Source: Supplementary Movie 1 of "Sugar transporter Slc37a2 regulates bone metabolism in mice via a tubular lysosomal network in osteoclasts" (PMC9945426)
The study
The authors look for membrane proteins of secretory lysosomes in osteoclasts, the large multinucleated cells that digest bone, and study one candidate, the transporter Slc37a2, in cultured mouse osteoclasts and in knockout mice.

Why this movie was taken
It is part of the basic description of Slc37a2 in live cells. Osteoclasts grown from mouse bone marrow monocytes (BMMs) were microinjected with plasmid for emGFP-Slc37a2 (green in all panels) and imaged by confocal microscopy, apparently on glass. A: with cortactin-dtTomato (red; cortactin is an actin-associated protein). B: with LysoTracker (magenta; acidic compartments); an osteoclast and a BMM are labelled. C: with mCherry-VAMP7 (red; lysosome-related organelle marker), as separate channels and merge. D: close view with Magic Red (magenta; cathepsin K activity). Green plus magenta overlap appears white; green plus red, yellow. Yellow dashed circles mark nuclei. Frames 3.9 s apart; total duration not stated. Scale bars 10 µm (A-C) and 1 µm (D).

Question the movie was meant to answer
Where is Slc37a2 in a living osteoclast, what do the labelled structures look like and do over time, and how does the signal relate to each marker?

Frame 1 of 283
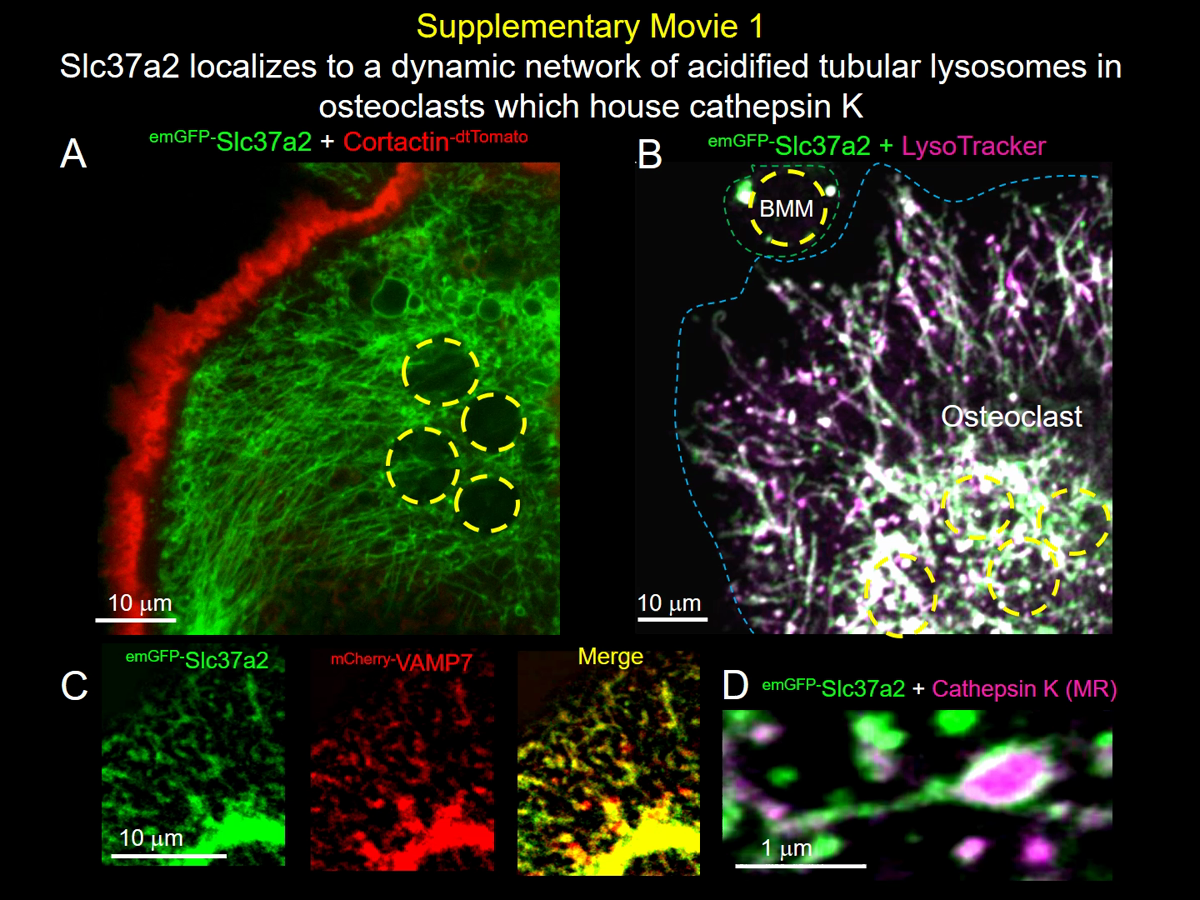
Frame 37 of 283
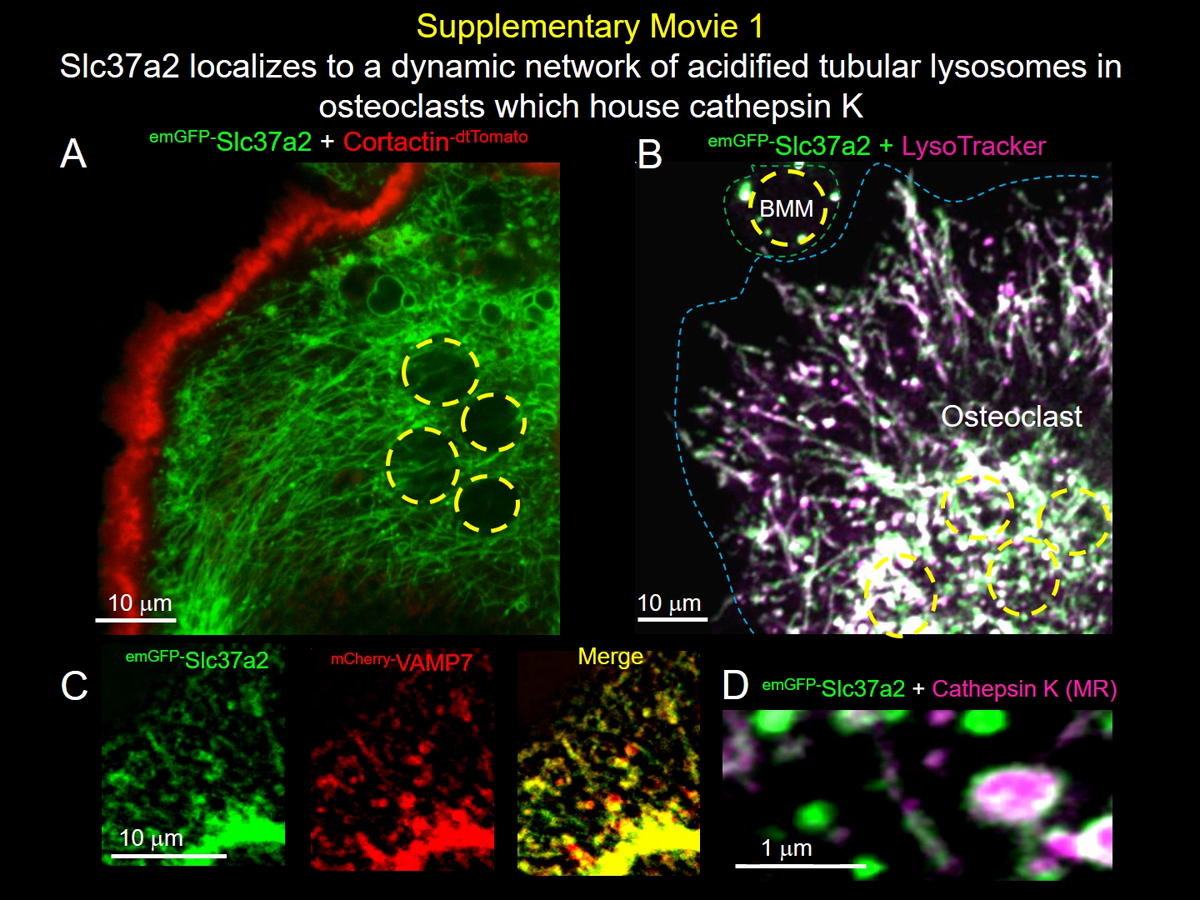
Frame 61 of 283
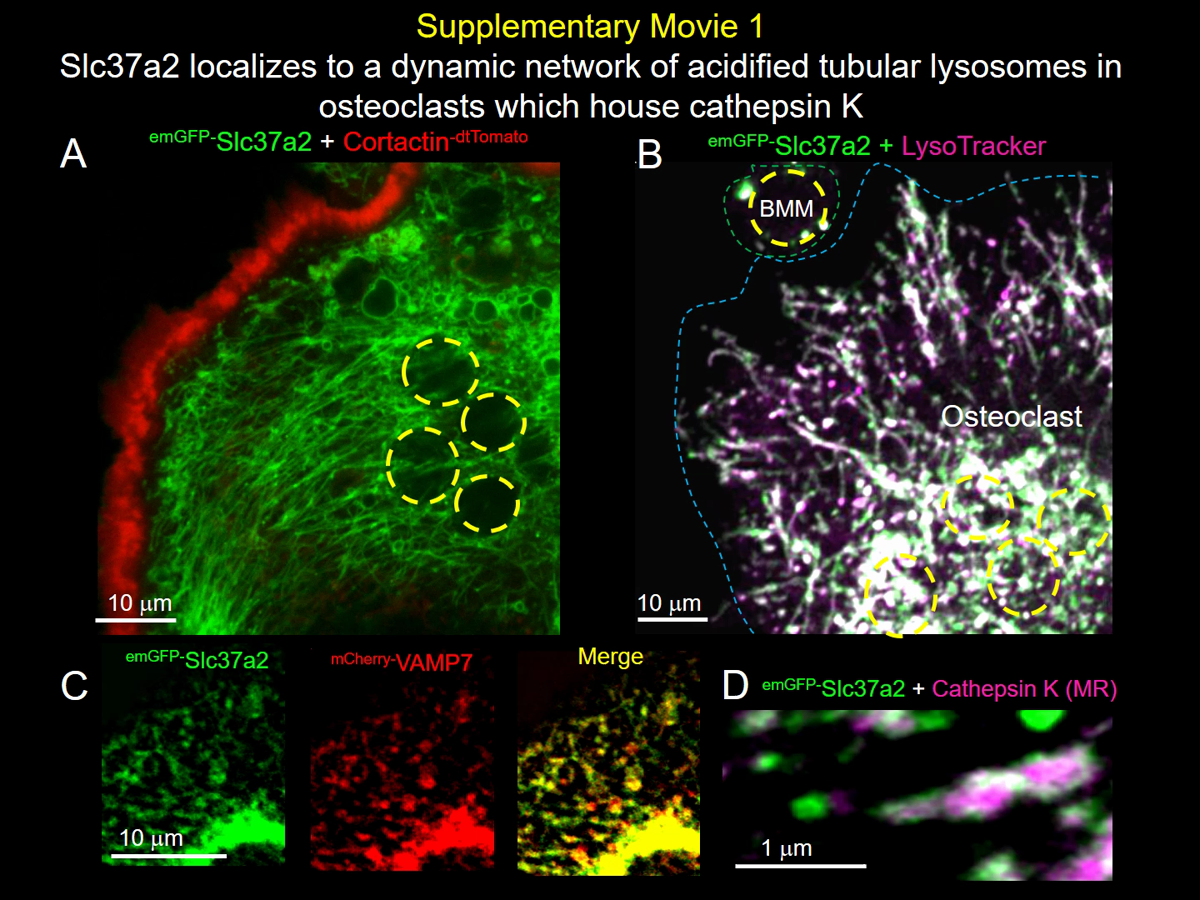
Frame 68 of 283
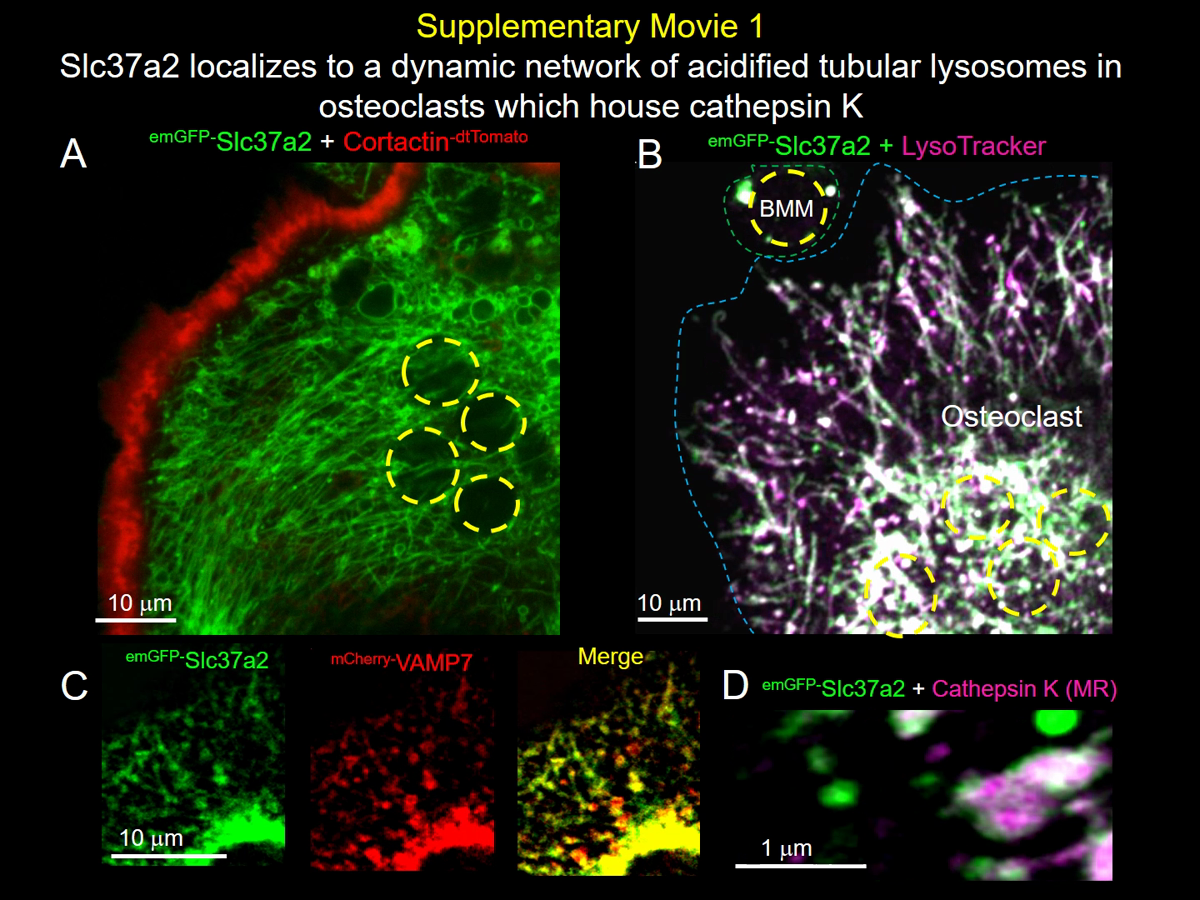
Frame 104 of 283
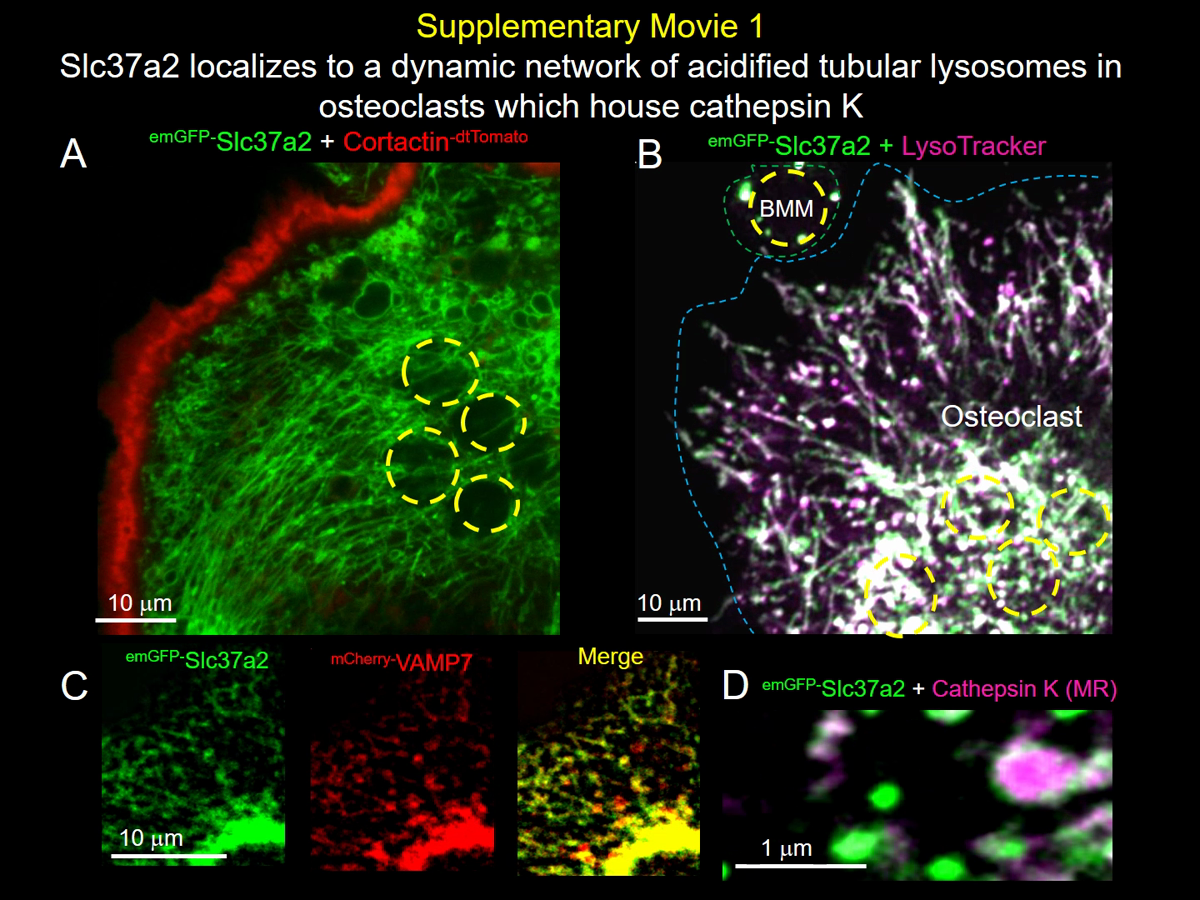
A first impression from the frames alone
Slc37a2 tubules stop behind the actin belt, and the boundary moves with it. Seen: most Slc37a2 tubules end short of the cortactin belt throughout, and the tubule front moves outward by about 4 µm along the side of the cell as the belt's inner edge does. In the LysoTracker cell, many tubules also end before the drawn cell outline. Known: sealing zones are described as poor in organelles. Inference: belt actin may block the tubules, or microtubule tracks may end there, so that secretory lysosomes are kept on the ruffled-border side. This may be how osteoclasts aim secretion, even on glass.

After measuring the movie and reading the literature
Lysosome tubules stay behind a moving actin belt
In one bone-digesting cell on glass, tube-shaped lysosomes end about 1 to 2.5 micrometres behind the actin belt at the cell edge and both move outward over about four minutes, but the nuclei move the same way and no test shows that the belt holds the tubules back.

The tests that would show why the tubules stop (removing the belt, labelling microtubules, a z-stack of this cell) cannot be run on these movies. The cause is therefore untested, and what follows is one cell in one plane.

An osteoclast on glass carries a belt of podosomes, small actin-based adhesions, near its edge. Cortactin marks it in panel A; the Slc37a2 tubules behind it are secretory lysosomes. The first reader saw that the tubules stop behind the belt and that the boundary travels with it.

The first part holds in 1 of 1 cortactin-labelled cell. Slc37a2 signal within the belt is about 7-14 grey levels, against 62-92 three micrometres inward, and bright tubules are essentially absent from the belt. The front passes the belt's inner edge in at most 0.5% of line measurements. A few puncta enter the gap.

The second part is weaker. The film holds 65 distinct images, about 4.2 minutes, before looping. On the left the front advances 4.0 µm but the belt's inner edge 2.3 µm; on the diagonal side, 3.5 and 3.1 µm. The gap narrows from 1.7 to 0.7 and from 2.5 to 1.65 µm. With the slow trend removed, the edges do not co-vary (r = 0.07 and 0.09). Four of four nuclear shadows and a vacuole travel 3-5 µm leftward too, while a neighbouring cell shifts 1-1.8 µm. I infer that the cell creeps outward carrying both structures. Against this, fixed-window flow found almost no leftward motion in the peripheral tubules and left belt.

The one other movie with an actin label, 5B on bone, repeats the static pattern in one ring; joint motion there could not be established. Movie 3 tubules end short of the membrane on glass, without an actin label. In Movie 4 and Fig. 4e-f some tubules reach the outer membrane across the rim where the sealing zone is expected, against a strict wall. Panel B cannot test the idea.

The paper already reports these tubules within F-actin rings and their need for microtubules. I found no measurement of the gap on glass, though some supplementary images were not viewed. Organelle-poor actin zones in osteoclasts are established knowledge, while one opened paper places LAMP2 lysosomes at the sealing zone.

Aiming of secretion is untested. The exclusion is real but ordinary, with a small new measurement.

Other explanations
1. The belt acts as a local actin block (about 30% as a contributor; not exclusive). For: sharp edge; site displacement r = 0.54 on the left. Against: gap changes 1.7 to 0.7 µm, detrended r 0.07 and 0.09, r = 0.16 on the diagonal; no belt removal.
2. Microtubule tracks end at the belt (about 35% as a contributor). For: nocodazole sensitivity. Against: no microtubule label; osteoclast microtubules can reach podosomes (established knowledge).
3. Geometry or focus, tubules above the belt or no room at the thin edge (about 30% as a contributor). For: one plane. Against: nothing measured; the z-levels in Fig. 4 are other cells, on bone.
4. Stage drift explains most of the motion (about 10%). Neighbour shifts 1-1.8 µm against 3-5 µm, but it touches the moving belt and is an imperfect reference.
5. Display artefact, bleaching or threshold (about 5%). Relative thresholds and the raw green view argue against it; threshold sensitivity was not run.

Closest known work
Nearest: PMC9945426 (source; passages and figures opened): the same tubules lie within actin rings on bone. Left as new: only the gap behind the podosome belt on glass and its narrowing in one cell.
PMC10135754 (passages opened): LAMP2 lysosomes and F-actin in fixed osteoclasts on bone, peripheral in wild type and "also distributed to the sealing zone", against total exclusion; no live edge tracking.
PMC8639228 (passages opened): live podosome-belt movement and EB1 in osteoclasts; passages read do not cover lysosomes.
PMC6317158 (passages opened): review; ruffled border enclosed by the sealing zone; no organelle-exclusion statement found.
Not opened, openings only: PMC3207863, PMC5353622, PMC5979552.
That the osteoclast clear zone is actin-rich and organelle-poor is established knowledge; I opened no primary ultrastructure paper for it.

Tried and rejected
Fixed-window image flow: windows disagree because tubules slide; set aside in favour of nuclear and vacuole tracking, but its near-zero x-motion at the periphery counts against whole-cell motion. First crossing count on the left (10%): scale-bar text. Raw correlation 0.95: shared trends. Movie 5B edge coupling: thresholds jump, scale partly assumed, inconclusive. Panel B: no actin label.

